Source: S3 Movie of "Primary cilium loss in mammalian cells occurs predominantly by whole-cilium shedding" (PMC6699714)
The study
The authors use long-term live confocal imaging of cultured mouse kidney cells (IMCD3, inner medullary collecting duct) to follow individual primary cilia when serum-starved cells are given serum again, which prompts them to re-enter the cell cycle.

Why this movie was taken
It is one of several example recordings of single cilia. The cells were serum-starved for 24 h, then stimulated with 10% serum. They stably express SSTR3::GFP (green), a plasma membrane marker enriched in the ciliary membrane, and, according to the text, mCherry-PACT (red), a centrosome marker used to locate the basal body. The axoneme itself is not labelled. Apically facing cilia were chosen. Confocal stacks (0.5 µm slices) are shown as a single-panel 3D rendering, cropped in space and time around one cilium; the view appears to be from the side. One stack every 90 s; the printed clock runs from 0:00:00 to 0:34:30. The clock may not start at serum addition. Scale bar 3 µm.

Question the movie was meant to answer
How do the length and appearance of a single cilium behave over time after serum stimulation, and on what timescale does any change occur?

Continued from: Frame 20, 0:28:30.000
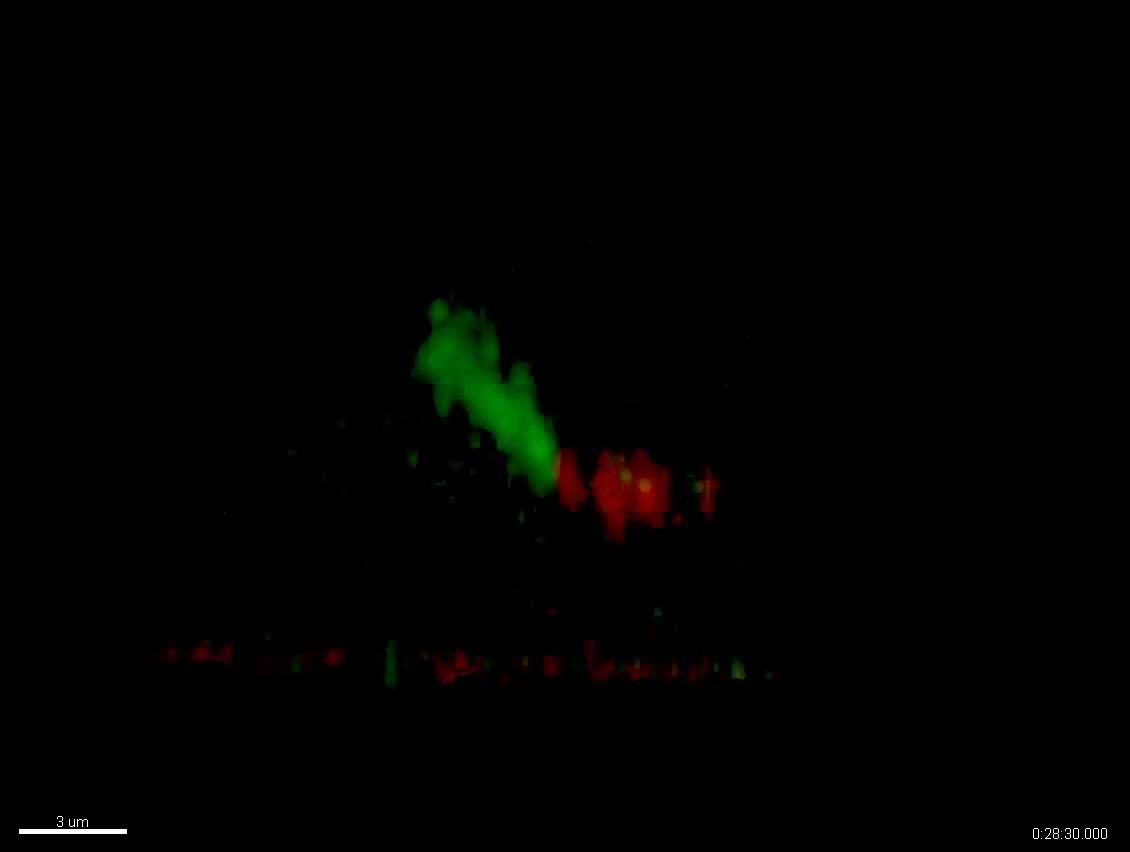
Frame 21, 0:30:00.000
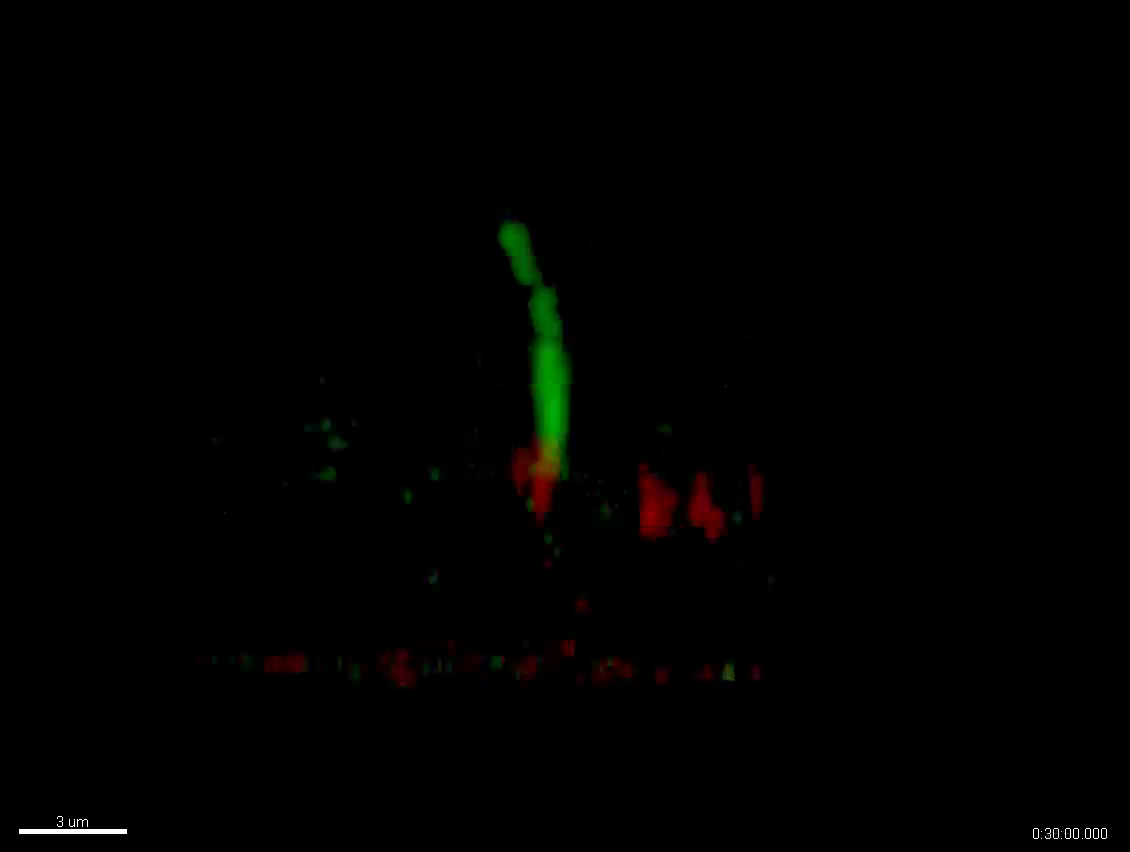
The cilium has straightened to nearly its full length and is still anchored, so the apparent shortening since 27:00 was probably foreshortening. Its SSTR3 membrane traces about 7.1 µm, against 6.1 µm, close to the 7.5 µm seen before the drop. Loss of the small bead and wisp is therefore no longer needed to explain the shorter lengths, though a few tenths of a micron of membrane could have gone unnoticed.

The 2 µm-wide distal mass has become a slim shaft within 90 s, which fits a tip sweeping through the stack better than lasting ballooning. The distal 3 µm or so is dimmer and thinner than the base, with two shallow constrictions. These could be slice steps or a more pliable distal region; neither segment has separated.

mCherry-PACT overlaps the foot again, with a second lobe about 0.6 µm away, consistent with a centriole pair. The neighbouring bodies no longer carry the bright SSTR3 puncta, so that overlap was weak evidence for vesicles.

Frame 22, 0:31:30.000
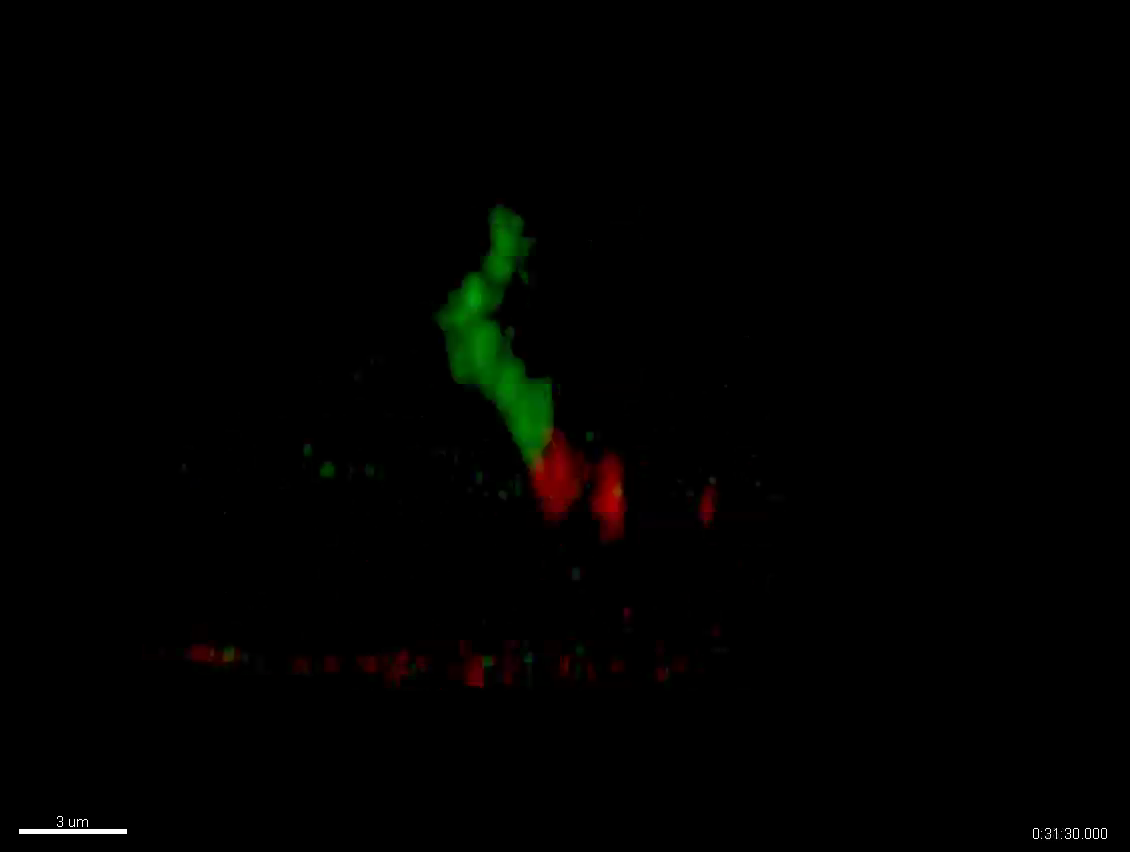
The cilium is still whole and attached, and within 90 s it has gone from nearly straight to sharply angled, with no loss of length. Its SSTR3 membrane traces about 7.8 µm along the bend, against 7.1 µm, a gain better explained by tilt and blur than by growth. The lower shaft leans over for about 4.5 µm, then the distal part kinks back the other way. A pliable distal axoneme pushed sideways could bend like this. However, the sheath is also dimmer, up to about 1.5 µm wide and cut by flat slice edges, so movement during the stack probably sharpens the kink and accounts for the apparent swelling. The shallow constrictions at 30:00 did not lead to separation.

The mCherry-PACT signal at the foot has broadened to about 1.5 µm, and another body lies some 1.5 µm away. A neighbouring object has probably drifted to overlap the basal body again, so docking is inferred and centriole separation remains unsupported.

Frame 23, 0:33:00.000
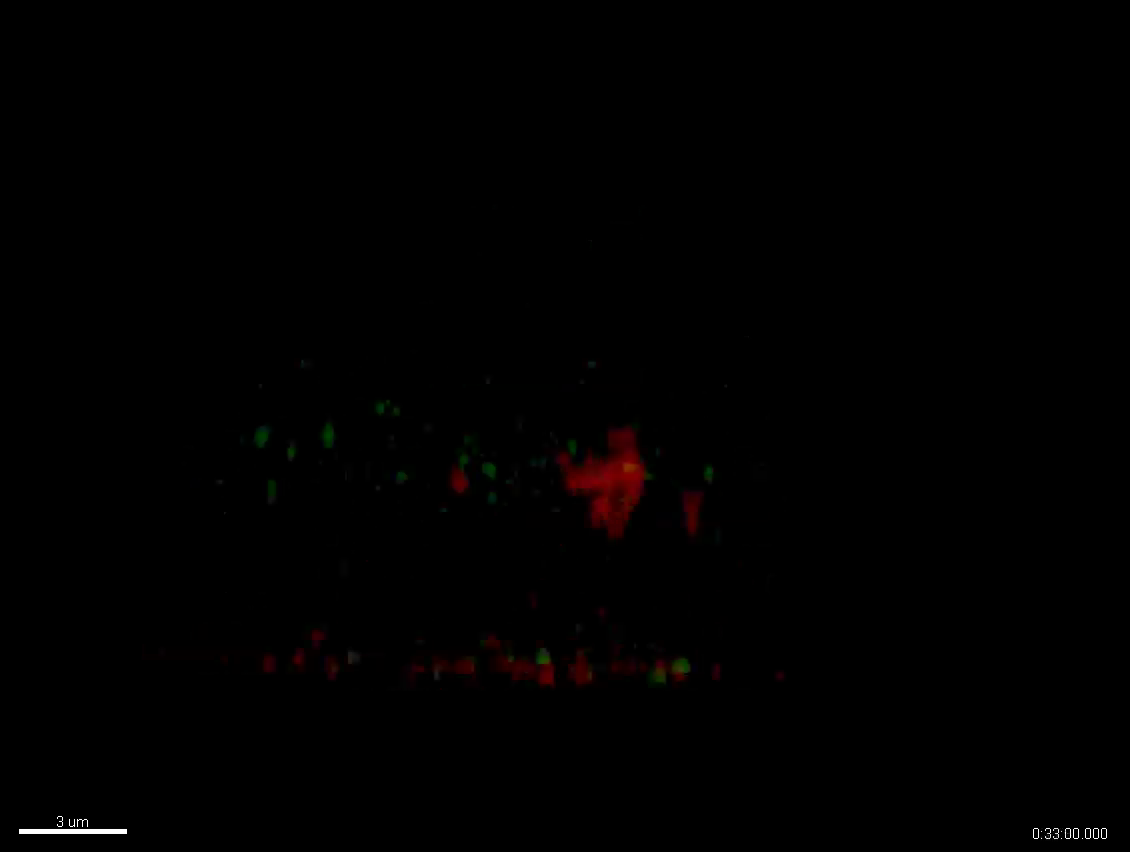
The cell has lost its whole cilium in 90 s or less, most likely by shedding. At 31:30 SSTR3 membrane traced about 7.8 µm; now no shaft or clear stump remains, although an SSTR3 punctum overlapping the mCherry-PACT mass leaves room for a tiny one. Resorption would need over 5 µm/min, after half an hour without sustained shortening, whereas serum-stimulated cilia in the same cell type elsewhere disassembled at about 0.3 µm/h, mainly by gradual resorption (PMC12324684). An abrupt break near the base, probably around the transition zone, fits better. In other systems katanin can sever axonemes, but this movie shows neither the cut nor a detached shaft, which may have drifted away.

Movement out of the crop is less likely because mCherry-PACT and surface SSTR3 puncta remain at the usual level, though one frame cannot exclude it. The puncta are more prominent than 90 s ago but within their earlier range, and far too small and dim to account for the lost membrane, so wholesale fragmentation or retrieval is not evident. The kink at 31:30 may have been early weakening, but similar bends had recovered.

mCherry-PACT now forms a branched mass about 2.3 µm wide, probably including the basal body and a neighbouring object; centriole release cannot be judged.

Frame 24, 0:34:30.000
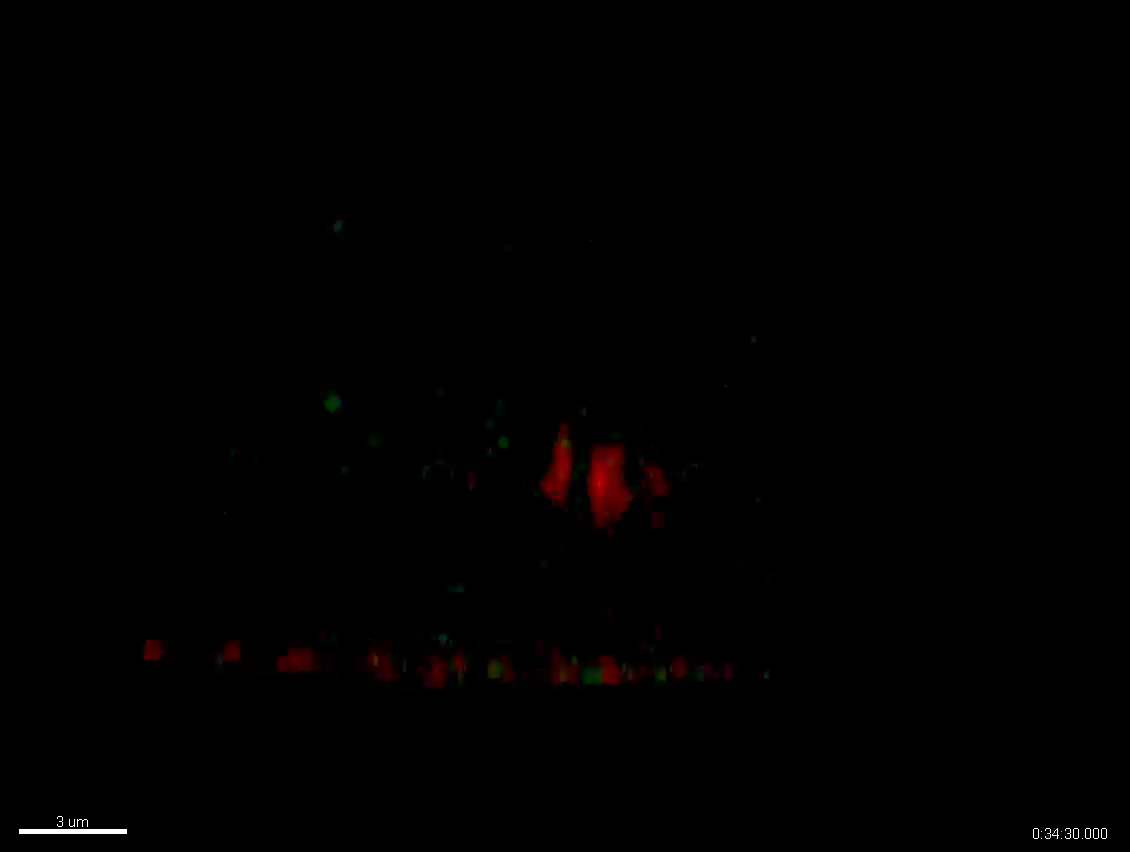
The cilium stays lost: 90 s later the cell surface still bears no SSTR3 shaft or clear stump, so a one-frame dropout is now unlikely and there is no sign of regrowth. The cilium held roughly 5 to 8 µm for over half an hour, then vanished within one 90 s interval. This favours shedding of nearly the whole cilium over gradual resorption, although the break itself and the freed cilium were never seen.

SSTR3 puncta near the surface are fewer again, so their rise at 33:00 was probably fluctuation, and retrieval of ciliary membrane into them looks still less likely. A tiny SSTR3 speck high above the surface is far too small to be the lost cilium.

The branched mCherry-PACT mass now appears as two bodies, each about 2.3 µm tall and 1.3 µm apart, with a smaller one alongside, supporting overlapping neighbours. Without the cilium, the basal body cannot be identified. Centriole release and cell-cycle re-entry therefore remain untested here.

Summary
A kidney collecting duct cell holds its primary cilium as an antenna: a microtubule axoneme grown from the docked mother centriole and sheathed in receptor-rich membrane. Intraflagellar transport is known to maintain it, and serum re-entry generally ends with its loss. Here the SSTR3-marked cilium stood on a basal mCherry-PACT signal from 0:00 to 31:30. Its apparent length scattered between about 5 and 8 µm without a decline; if anything it averaged about 6 µm up to 10:30 and 7 µm from 12:00, which may be a change of tilt. Short readings at 7:30 and 27:00 (about 5 µm) recovered, to 7 µm by 12:00 and 30:00, so they were probably foreshortening. The shaft leaned, bent and straightened repeatedly, as a flexible rod would when moved by fluid or by its base; in other work actin-driven cortical activity shakes the basal body (PMC7105448). Sway during the stack contributed, but the limits of the imaged volume give no sign of a turning view. A bead and thread at the tip (25:30) never visibly detached. Further mCherry-PACT bodies appeared near the base from 16:30. At 31:30 the cilium was sharply angled but about 7.8 µm long; at 33:00, 34:30 and 36:00 it was absent.

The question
Partly answered. The timescale is clear: the cilium kept its length for at least 31.5 min, then went from about 7.8 µm (31:30) to no visible shaft or clear stump (33:00, still absent at 36:00). Loss therefore took 90 s or less, with no preceding gradual shortening (compare 0:00, 12:00, 19:30 and 30:00). The scatter before loss is no alarm: a serum-starved cilium in the study's S1 movie varied as much between frames (about 0.9 µm standard deviation, against 0.8 µm here, including tracing error) and was still present near the end of 12 h. Gradual resorption is a poor fit, since it would need over 5 µm/min, against 0.016 µm/min for the cilium in the S2 movie; shedding of nearly the whole cilium fits best. The mechanism is inferred here, because neither the break nor a freed cilium was seen, and the axoneme is unlabelled. In the S5 movie released ciliary membrane was visible above the cell for only two stacks 54 s apart, so a freed cilium could easily leave this small crop between 90 s stacks. One cilium, without a clock tied to serum addition, cannot show that serum caused the loss, even beside one starved example.

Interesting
1. The distal cilium looked more pliable than the base, with narrow necks (9:00 to 10:30) and a bead and thread (25:30). Its axoneme may be thinner there, or membrane may form tip vesicles. Confidence is low to moderate, because sway between slices can mimic this. An axonemal label with fast light-sheet imaging, then electron tomography, would test it.

2. No clear stump remained, which suggests a break near the base, perhaps at the transition zone. Confidence is moderate for the site and low for any severing enzyme; the bend at 31:30 may be unrelated. Imaging axoneme and transition-zone markers every few seconds, collecting cilia from the medium and depleting katanin would test this.

3. Large mCherry-PACT bodies, about 2 µm long, appeared within a few microns of the base from 16:30 and changed position by up to about 3 to 4 µm between stacks, too coarsely sampled to follow individually. They could be aggregates, mCherry-filled vesicles or a neighbour's centrosome; a separating daughter centriole is less likely. Confidence in their identity is low. Centrin, distal-appendage and lysosome markers, with faster imaging and a wider field, would distinguish these.

